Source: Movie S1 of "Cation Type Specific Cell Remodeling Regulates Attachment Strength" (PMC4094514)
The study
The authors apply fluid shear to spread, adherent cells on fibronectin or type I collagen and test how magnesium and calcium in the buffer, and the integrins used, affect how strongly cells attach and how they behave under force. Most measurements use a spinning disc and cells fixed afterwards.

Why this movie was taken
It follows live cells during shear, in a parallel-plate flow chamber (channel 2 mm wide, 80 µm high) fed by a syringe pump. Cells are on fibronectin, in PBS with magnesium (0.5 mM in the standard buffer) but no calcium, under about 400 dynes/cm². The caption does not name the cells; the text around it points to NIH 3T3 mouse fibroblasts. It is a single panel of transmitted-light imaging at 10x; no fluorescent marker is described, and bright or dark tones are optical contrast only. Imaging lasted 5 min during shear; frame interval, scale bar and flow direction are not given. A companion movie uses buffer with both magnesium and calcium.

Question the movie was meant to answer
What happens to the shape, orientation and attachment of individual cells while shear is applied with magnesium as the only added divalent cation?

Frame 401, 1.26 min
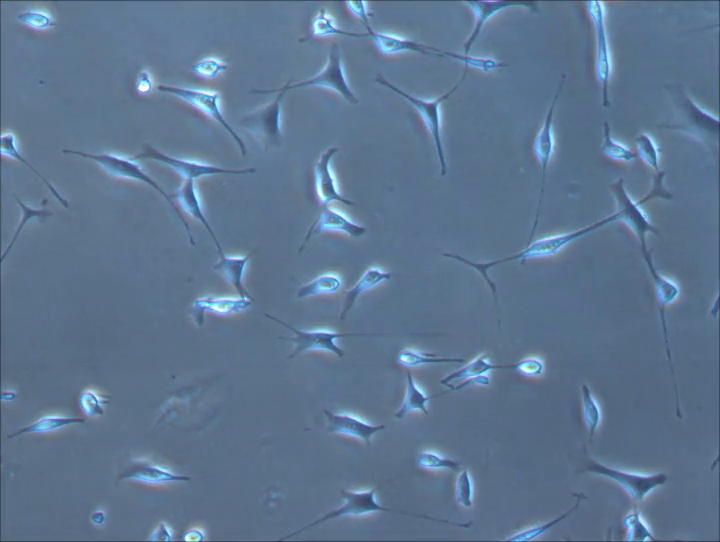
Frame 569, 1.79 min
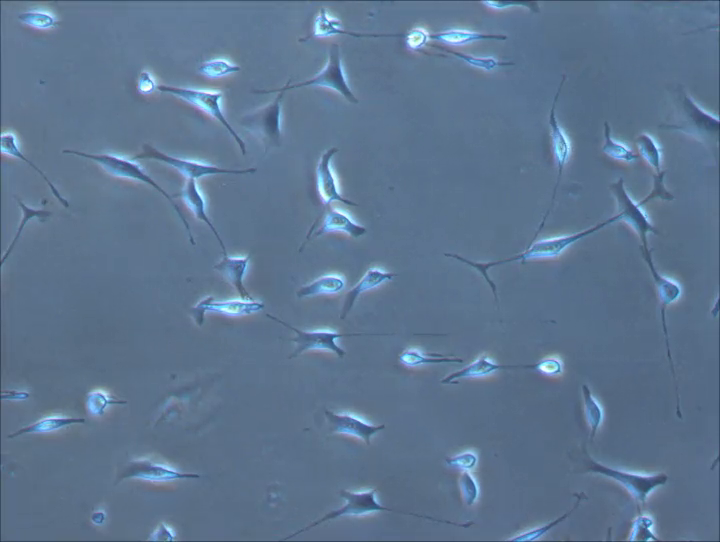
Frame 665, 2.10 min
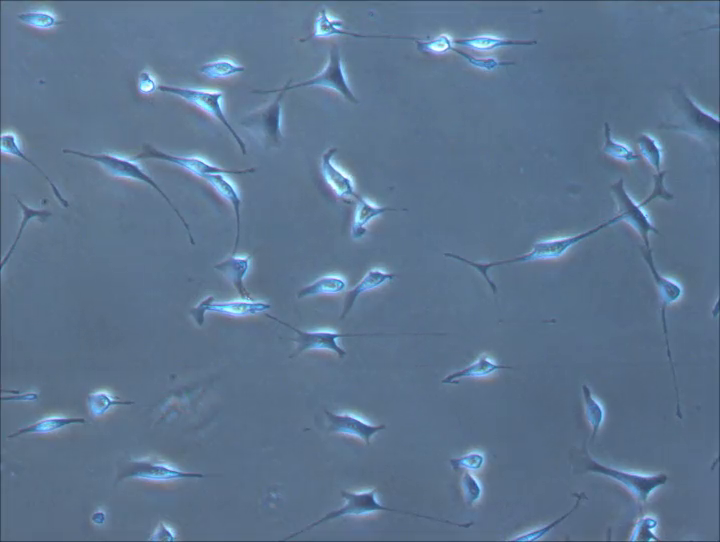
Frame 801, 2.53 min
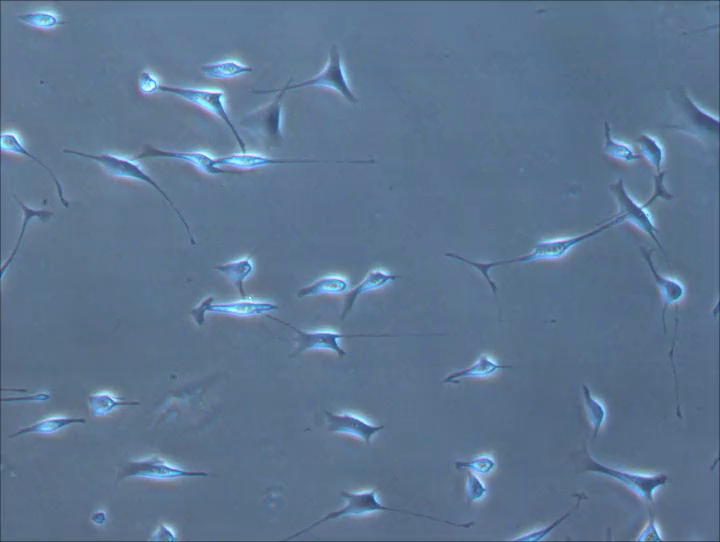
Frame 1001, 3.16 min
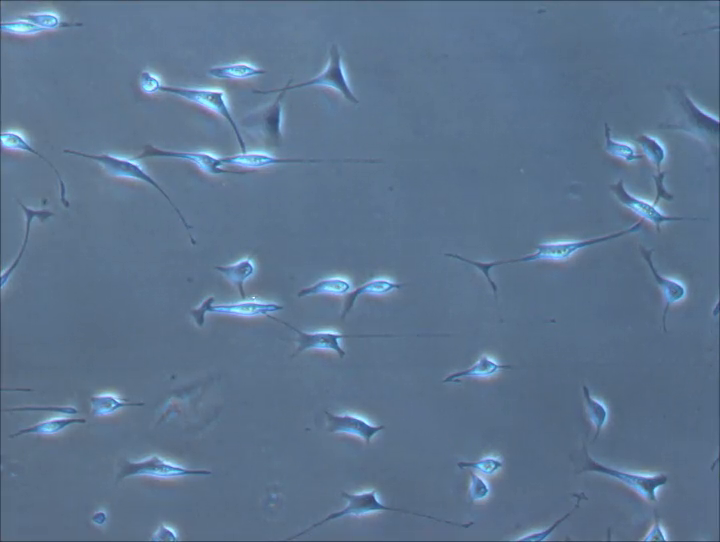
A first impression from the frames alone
Cell-to-cell links carry large drag with no added calcium. Seen: a released cell streams on a long link to its neighbour, and a chain of cells hangs from one anchor for about half a minute under strong shear. Established: classical cadherin adhesion needs extracellular calcium, and this buffer has none added. Inference: the links could be membrane tubes, cytoplasmic bridges between sister cells, matrix fibrils bound from both sides by magnesium-supported integrins, or tangled processes. Residual calcium is also possible. The background does not consider cell-cell coupling, yet it decides who is lost here.

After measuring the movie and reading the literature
Torn-off fibroblasts hang from neighbours in strong flow
In one movie of fibroblasts in strong flow with magnesium but no added calcium, four groups of cells showed a released cell hanging at or from a neighbour, and in one of these four the anchoring cell slid downstream and was lost with its load; what the links are made of, and whether calcium matters, was not tested.

No test in this movie identifies the links, their adhesion molecule or a role for calcium. EGTA plus magnesium, cadherin and fibronectin labelling, dye transfer and a touching-versus-isolated count would be needed; none can be run here. What remains is a mechanical observation in a few cells.

In four groups a released cell hangs at or from a neighbour. In one of four the anchor was lost with its load; in three the neighbour stayed. A further touching pair vanished together.

The one loss is the chain in the upper middle field. From frame 559 to 730, 32 s, a rounded cell and a second in line hang on a straight link from an upstream anchor, with a small cell at the side. The anchor's process already reached its neighbour at frame 1. The gap grows from 78 to 168 px. Until 685 the anchor shifted 1.25 px, no more than one of four reference patches (1.2 px). Then the small cell's process shortens, the chain jumps downstream and the anchor slides to 6.45 px by 730, against 0.1-1.75 px in the references. At 733 the whole group is gone. Load transfer explains that order best, but it is one event, and the anchor was itself under flow and may have been failing.

The three-pointed cell is real: it hangs from the process tip of the cell above at 490-493. The process lets go by 496, and the released cell stays in view to about 535, its link out of the field. The upper cell stays in place to at least 649. The tip may have been held by the glass. The other two groups last longer or leave the neighbour in place.

The links are probably ordinary processes or retraction fibres, since single cells in this buffer trail actin-rich tails; that is inference. The first reader's calcium argument is incomplete: the cells came from 1.8 mM calcium medium and no chelator is stated. EGTA removes fibroblast cadherin ruptures elsewhere, and fibronectin-integrin glue is known in aggregates. Neither was tested here.

In the companion movie both examined losses left the neighbour in place; too few to say that calcium matters. The source text and viewed figures treat cells singly. Nanotubes under weaker flow are the nearest separate result opened. This is a new instance of a known kind. Its use is modest: in cultures with touching cells, losses may not always be independent.

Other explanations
1. Link tip held by fibronectin on the glass, not by the neighbour. For: single-cell tails have paxillin-marked feet; fits Group 1 and perhaps Group 3. Against: A slides and is lost with the chain; apparent sideways shift of the link, itself partly explained by A's movement. About 40% for Group 1, 15% for the chain.
2. Anchor A failed by its own drag and the chain followed. For: n=1; another patch also crept, 1.75 px. Against: the excess begins as the chain is freed from D. About 30%.
3. Residual classical cadherin contact. For: cells came from 1.8 mM calcium medium, and the buffer has no stated chelator. Against: EGTA abolishes or reduces fibroblast cadherin ruptures (PMC8190030), a harsher condition than nominally calcium-free. About 25%.
4. Fibronectin bound by integrins from both sides. For: known in aggregates. Against: no fibril seen or tested. About 30%.
5. Sister-cell bridge. No division seen; four bodies in the chain. About 10%.
6. Bare membrane tube. Tens of pN from general knowledge against tens of nN estimated drag with an assumed 7.5 µm radius; inference. About 5%.
7. Tangling or a common flow surge. For: simultaneous losses. Against: taut link and gradual slide. About 10%.
8. Drift or video artefact: excluded as the cause of the late slide, not of shifts up to about 1.75 px.
Rivals 3-6 concern the link's nature and are not exclusive of the main reading.

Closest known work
Nearest opened: PMC4094514 (source): same movie and single-cell tails; left as new is only the description of links between neighbours taking load, n=4 groups, with anchor loss n=1. PMC9551289 (opened, passages): nanotubes between HEK293 cells under flow to 43.2 dyn/cm2, F-actin needed for tensile strength; about tenfold lower stress, no anchor pulled off in the passages read. PMC2912296 (opened, passages): alpha5beta1-fibronectin as indirect cell-cell glue in aggregates; no flow or tethers. PMC8190030 (opened, passages): EGTA abolishes or reduces fibroblast cadherin ruptures. PMC6857480 (opened, passages): review of shear detachment, no neighbour load transfer in passages returned. Listing only, not opened: PMC3184095, PMC3359283, PMC4928115. Search matched titles and abstracts only, so an older observation may have been missed.

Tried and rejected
Anchor pull-off as the general outcome: rejected, 1 of 4 groups. Using only the two stillest references: rejected, since the other two moved 0.75 and 1.75 px by 730. Upper cell of Group 1 stretched before its process let go: 0.25 against 0.05 px, inconclusive. Upper cell lost with its load: rejected, still in place at 649. Automatic loss counting: inflated by motion and compression. S2 as a calcium control: too few contacts. Link-position tracing: noisy.

